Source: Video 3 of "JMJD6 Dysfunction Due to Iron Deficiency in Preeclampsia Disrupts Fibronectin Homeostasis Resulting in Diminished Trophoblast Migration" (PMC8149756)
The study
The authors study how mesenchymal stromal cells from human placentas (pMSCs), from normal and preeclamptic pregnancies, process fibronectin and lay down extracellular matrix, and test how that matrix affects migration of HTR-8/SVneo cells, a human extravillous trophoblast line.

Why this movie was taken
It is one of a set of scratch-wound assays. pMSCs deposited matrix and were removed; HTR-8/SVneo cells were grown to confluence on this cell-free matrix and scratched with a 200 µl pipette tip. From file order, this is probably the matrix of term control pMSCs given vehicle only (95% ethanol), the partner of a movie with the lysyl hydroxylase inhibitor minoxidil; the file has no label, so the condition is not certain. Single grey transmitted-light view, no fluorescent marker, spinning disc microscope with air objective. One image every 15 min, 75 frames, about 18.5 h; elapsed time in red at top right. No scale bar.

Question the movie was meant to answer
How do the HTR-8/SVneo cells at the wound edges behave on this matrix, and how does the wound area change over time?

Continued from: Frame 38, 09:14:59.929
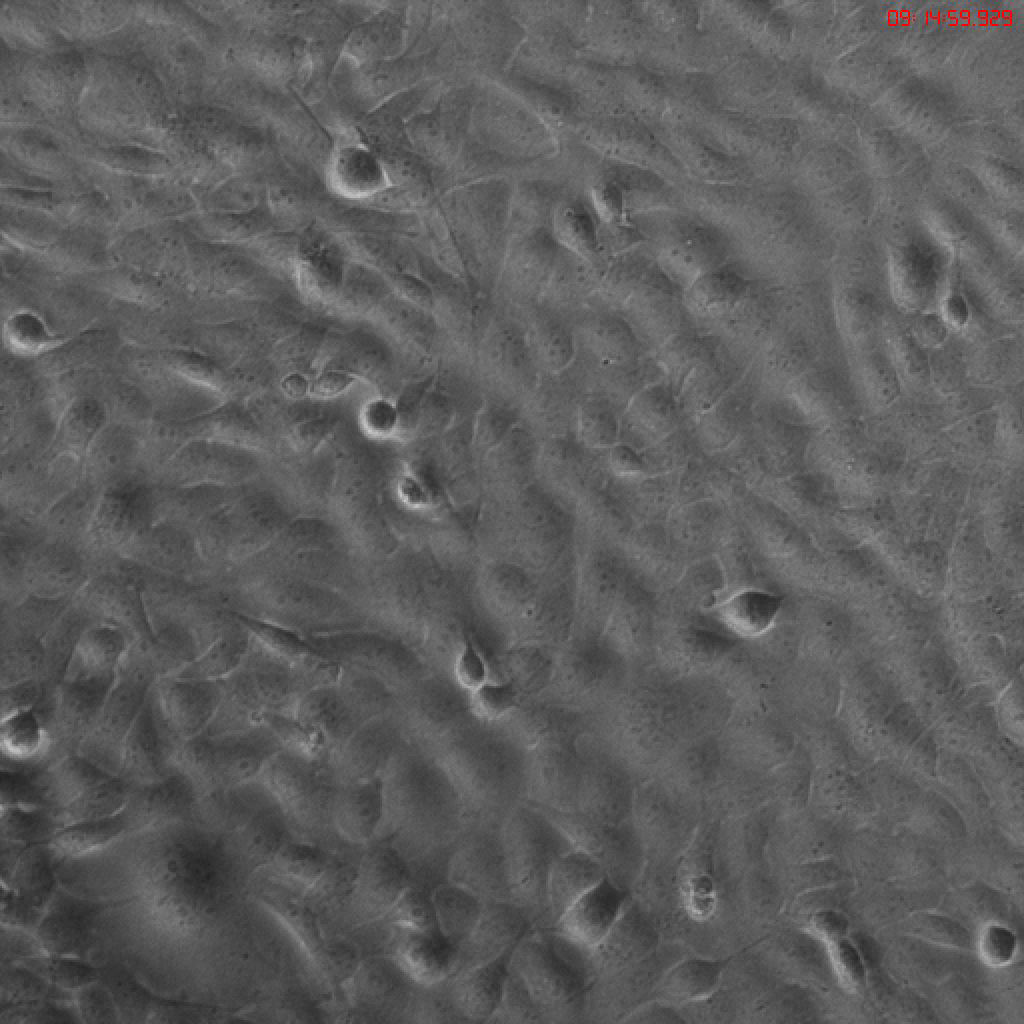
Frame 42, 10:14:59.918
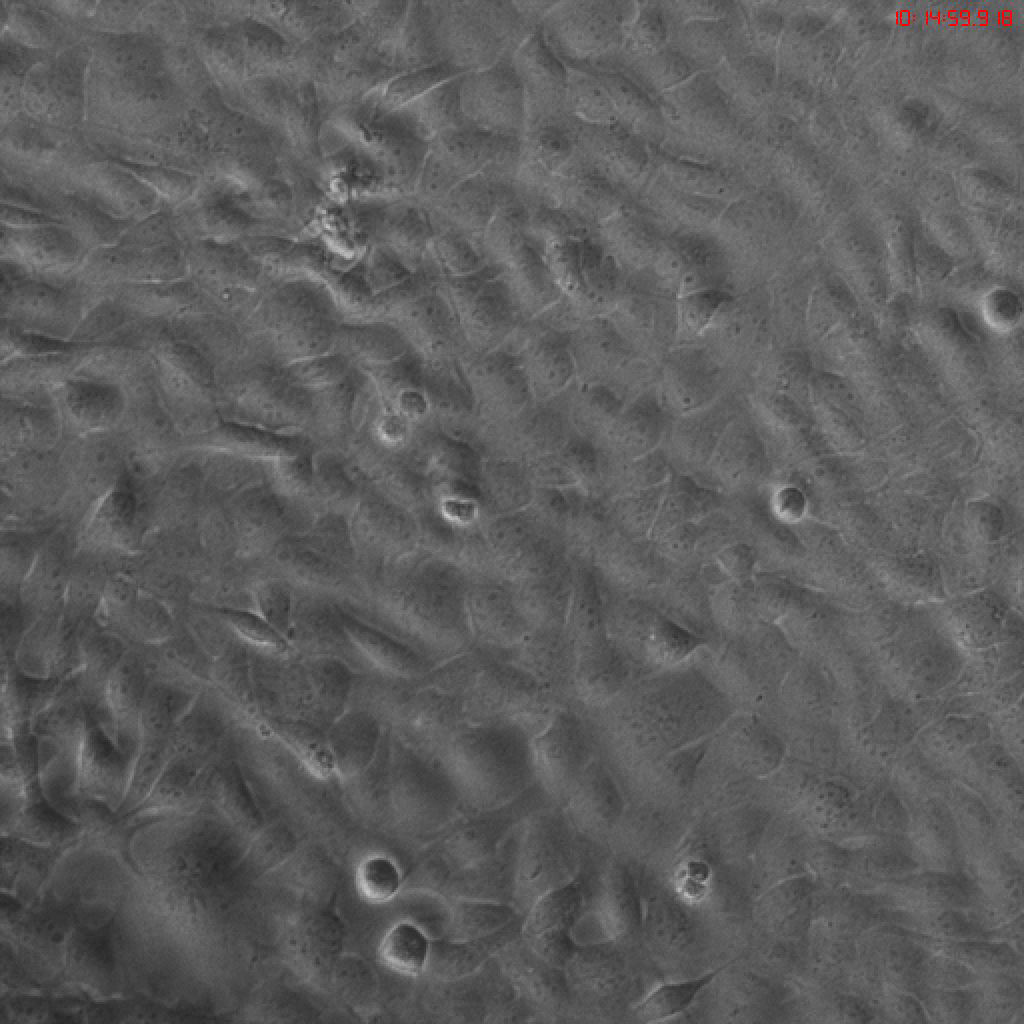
The closed trophoblast sheet keeps renewing itself through rapid division. The upper-bridge cell stayed spherical for about 45 minutes, then within 15 minutes stretched into two adjoining granular, heavily blebbed lobes. Blebbing of this kind accompanies apoptosis, but it can also occur in dividing cells when the cortex contracts strongly, and the two-lobed shape leaves division open. Without a death or chromatin marker neither is certain. Its tethers may be retraction fibres or belong to a detaching cell, and its surroundings remain covered.

At least four other rounded or compacting cells split within 15 to 30 minutes and their daughters flattened soon after, so adhesion recovers quickly even in a crowded layer. One cell near the former wound held its sphere longer and now appears as two small, granular round bodies, so its outcome is unclear. Four newly rounded cells suggest that mitotic entry continues without obvious contact inhibition.

Elongated cells still shift and change shape, but no gap reopens, implying that local rearrangement keeps the cover intact. Two older granular bodies still fail to respread.

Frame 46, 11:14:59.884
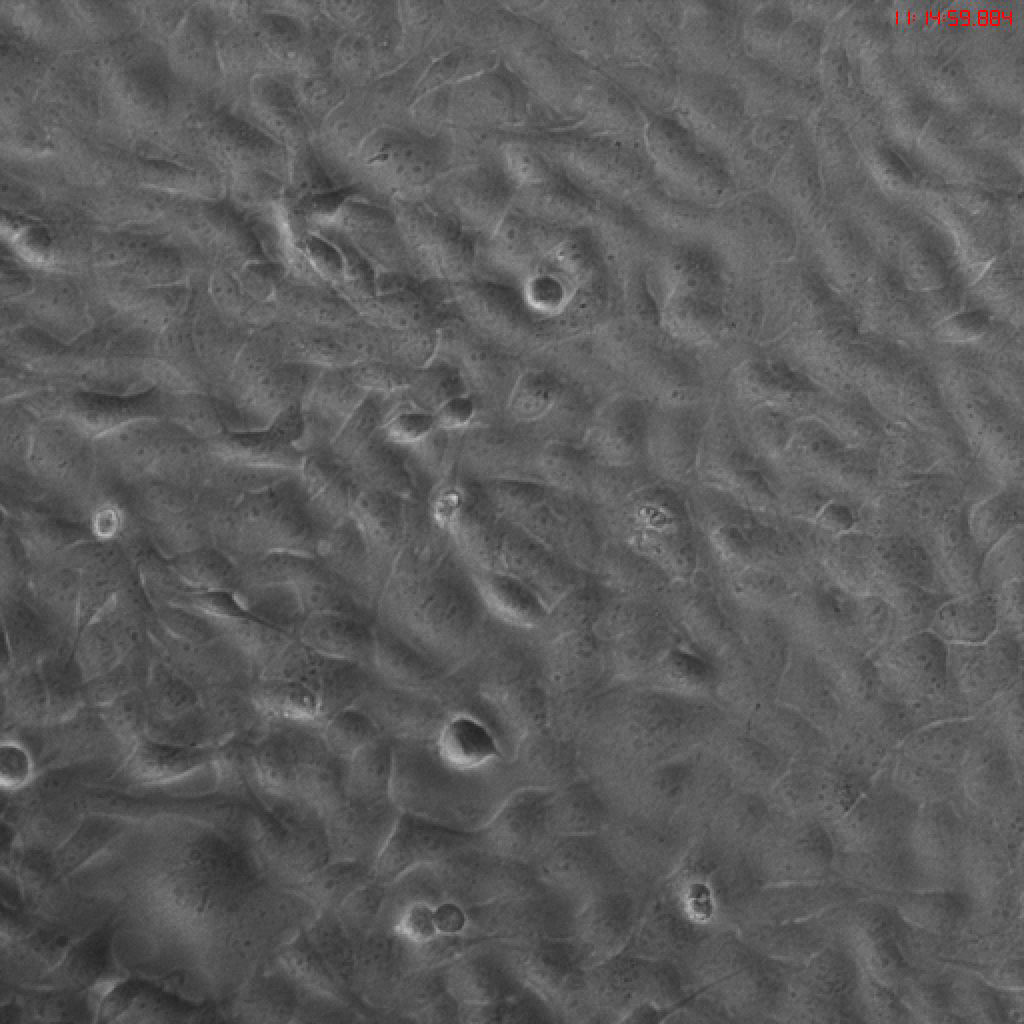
The closed trophoblast sheet keeps proliferating, and cells that looked compromised are recovering. The blebbed mass at the upper bridge resolved within 15 minutes into a small round body and a darker compact cell, and smooth, elongated cells lie there by the end of the hour. Cortical blebbing during division therefore fits better than apoptosis, although neighbours covering a detached cell is possible. The uncertain granular pair has also separated and begun spreading, favouring division.

Of the four round cells in my last note, three split. Two sets of daughters flattened within about 30 minutes, while the later pair is still round; the fourth respread at the field edge with no visible sister. Another cell rounded and paired within the hour, and several more are compacting. One leaves a smooth, curved-edged zone as it rounds, which may be thin lamella or a small transient opening. Otherwise cover holds, presumably because neighbours keep their grip.

Both persistent granular bodies remain. A new small refractile body and a vesicle-filled cell may be dying, but need longer follow-up.

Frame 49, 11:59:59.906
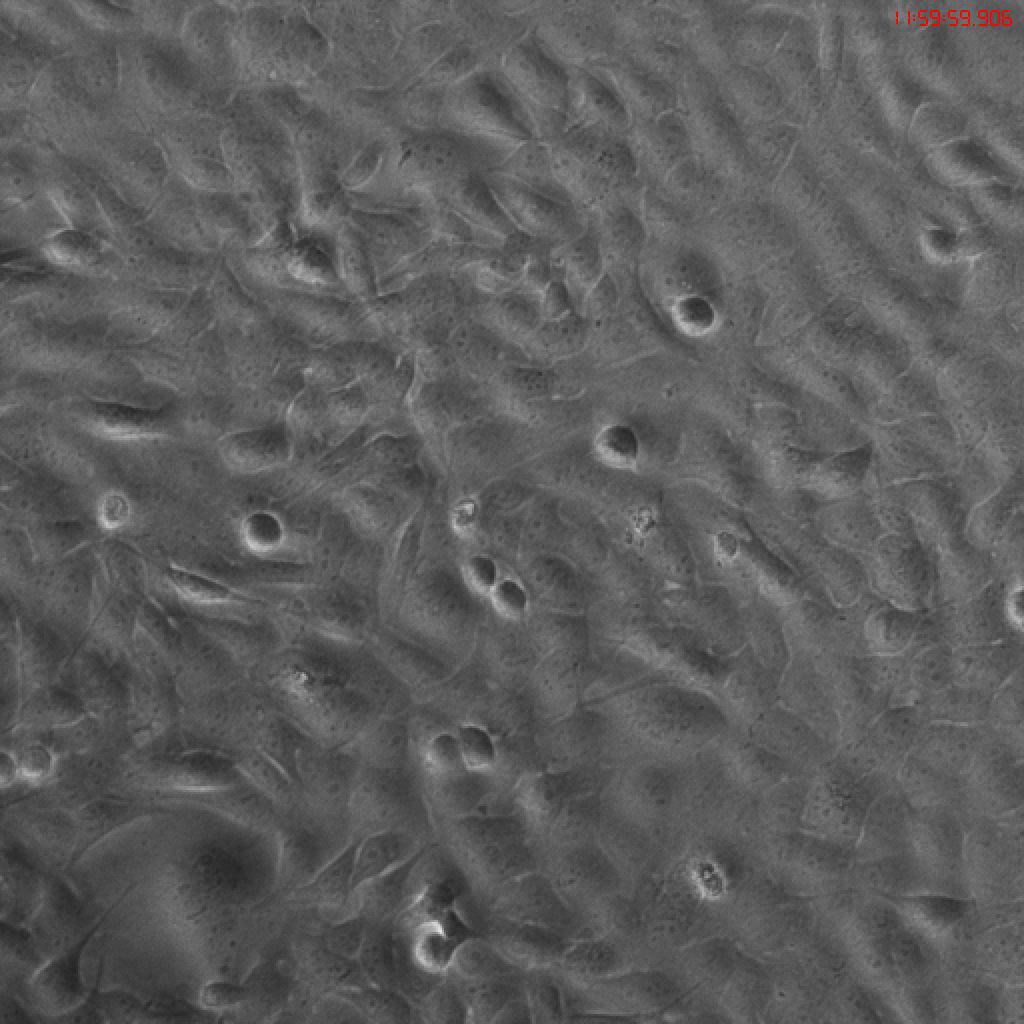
The closed trophoblast sheet remains intact while cells keep cycling through rounding, division and respreading. Two cells near the former wound that were compacting earlier became spheres and then pairs, one of them going from elongated to paired within 30 minutes. A round cell at the field edge also split. The smooth zone beside one dividing cell filled with textured cells within 45 minutes, so any opening was brief, though it may only have been thin lamella.

Another sphere turned lobed within 15 minutes, stayed so for the next 15, and now small spreading cells lie there. This second recovery strengthens the view that blebbing here accompanies division, probably reflecting cortical contraction and pressure rather than apoptosis.

At least three more cells have rounded, so crowding still has not visibly stopped mitotic entry. Respreading is uneven: earlier daughters flattened, but the late pair became a refractile, irregular mass after briefly lengthening, and its fate is unclear. Several granular bodies persist, consistent with death.

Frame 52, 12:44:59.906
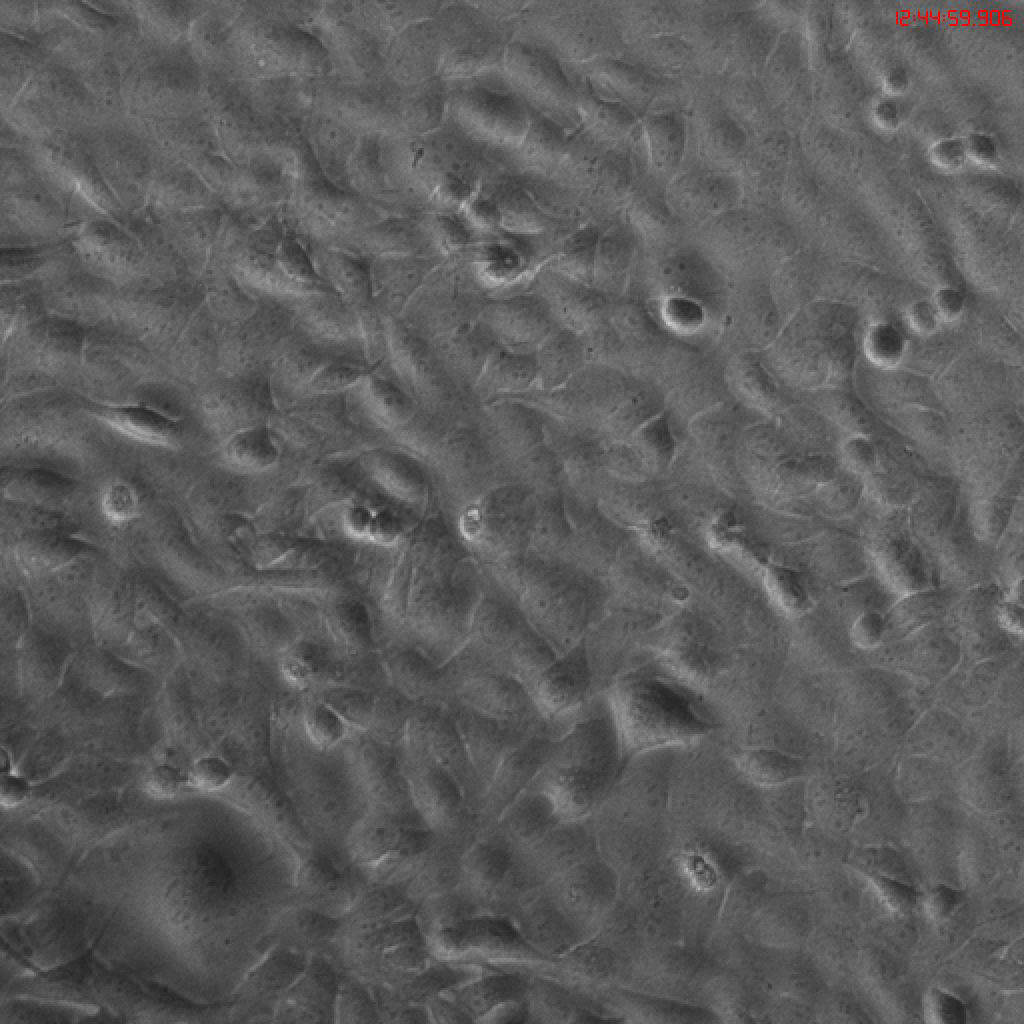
The closed trophoblast sheet is in a wave of division, with at least eight cells splitting across both original sheets in 45 minutes. Several went from flat to round to paired within about 30 minutes, including a cell along the former wound and others deep in the better-focused sheet. Older daughters flattened within 15 minutes, so their adhesions rebuild quickly despite crowding. One sphere near the former wound has stayed round throughout, perhaps from slow spindle assembly or mitotic arrest.

The irregular refractile mass also lost its form within 15 minutes, leaving flat cells, so this late pair probably respread. A large angular cell pulled in its edges over the last 15 minutes, probably by cortical contraction before mitosis. No clear gap opens around it, suggesting neighbours keep the cover intact.

Small granular bodies still persist, so cell gain appears to outpace loss. The very flat deep cell stays spread, with its dark centre, while its neighbours divide around it.

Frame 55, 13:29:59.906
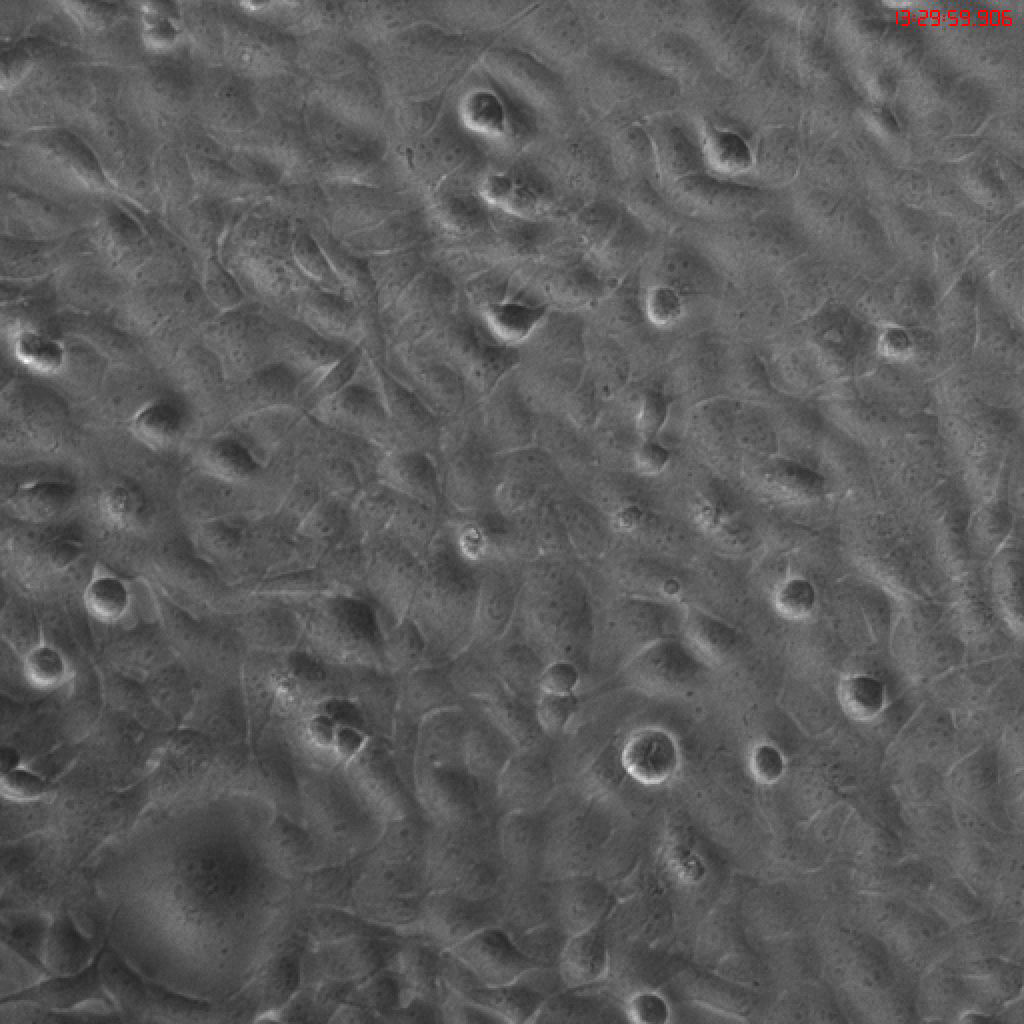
The division wave continues, with roughly ten cells now rounded singly across the closed trophoblast sheet while earlier daughters respread. The large angular cell rounded within 15 minutes, as expected for mitotic entry, but has stayed an undivided sphere for the next 30. Its unusual size may reflect extra chromosomes that slow spindle assembly, though no DNA label can test this. Neighbours still surround it without a clear gap.

Nearby, a flat cell went through the whole sequence: round at 15 minutes, elongated with a pinching waist at 30, and paired by 45. That waist probably marks an actomyosin ring driving cytokinesis. Another pair higher up is already separating and stretching, showing quick recovery of adhesion.

The long-rounded cell near the former wound is still single after about 90 minutes and now looks smaller, so slow mitosis, arrest and early death all remain possible. Small granular bodies persist, and the very flat deep cell keeps its shape without dividing.

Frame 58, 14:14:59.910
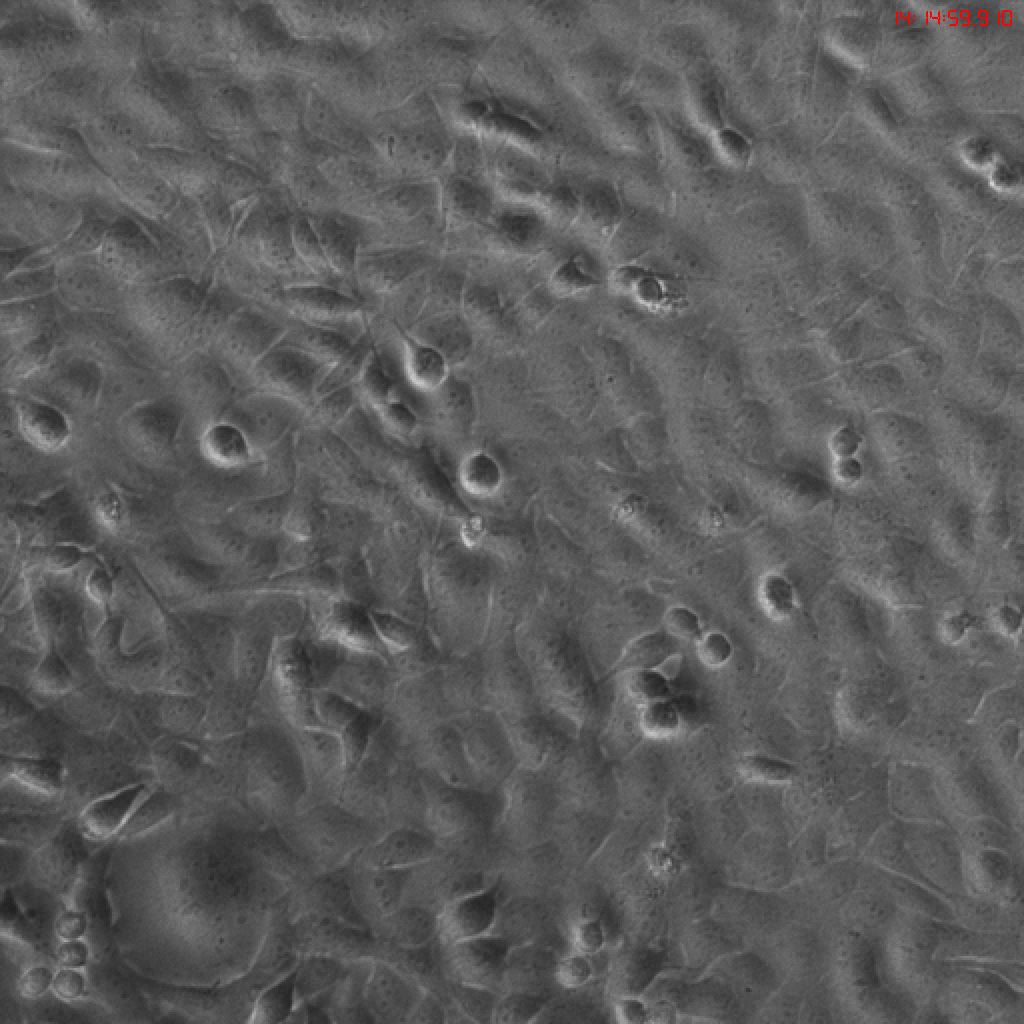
The closed trophoblast sheet is still dividing vigorously. The large sphere divided after roughly an hour of rounding, and its place now holds at least three rounded bodies. Multipolar mitosis could produce this, fitting my guess of extra chromosomes, although an adjoining cell or a large bleb could supply the third. Beside it, a newly rounded cell went through waist to separated pair in 30 minutes, the usual tempo here.

Next to the very flat cell, two neighbours rounded together and now form four small daughters. The flat cell's curved margin has sharpened and drawn in slightly, perhaps because its edge is thickening or neighbours are pressing on it. Elsewhere, several pairs respread within 15 to 30 minutes, so adhesion still recovers readily.

Not every rounded cell divides cleanly. The long-rounded cell near the former wound stayed a single sphere for about 1.75 hours, then became lobed and granular and has stayed so for 15 minutes, with a flatter body beginning to spread beside a round one. This could be a late, blebbing division or death, but similar cells recovered earlier. Another sphere stays single throughout. No clear gap opens.

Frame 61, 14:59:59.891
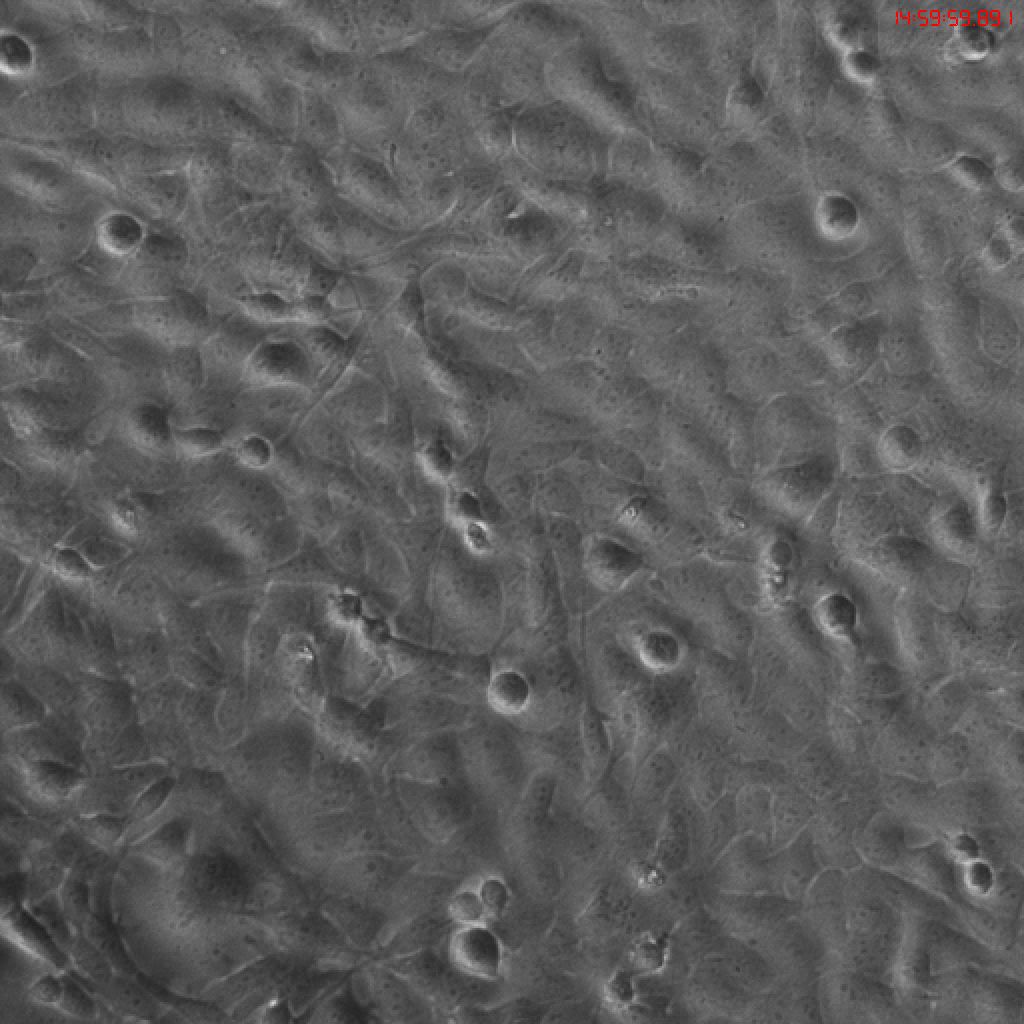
The closed trophoblast sheet keeps turning rounded cells back into spread ones while further cells enter mitosis. Behind the former wound, a spindle-shaped cell rounded within 15 minutes, paired by 30 and was flattening again by 45, while a nearby pair respread unevenly, with one daughter elongated and the other still round. At least three other spheres split toward the field edges.

The long-rounded cell, lobed and granular in my last note, flattened within 15 minutes and stretched out by 30, leaving a few fine granules. Its rounding of nearly two hours therefore ended in recovery rather than death, whether or not it divided. In drug-arrested cells, exit with survival and death are likewise competing outcomes of prolonged mitosis (PMC3006339). Another sphere then turned lobed and still looks granular, so its fate is open. Most of the large sphere's cluster and the four daughters beside the flat cell have flattened too. If the division was multipolar, that did not prevent early adhesion, but it says nothing about long-term survival.

Several new spheres, probably mitotic, show that crowding still does not visibly halt the cycle. Small granular bodies persist and no clear gap opens, presumably because neighbours keep their grip as others round.

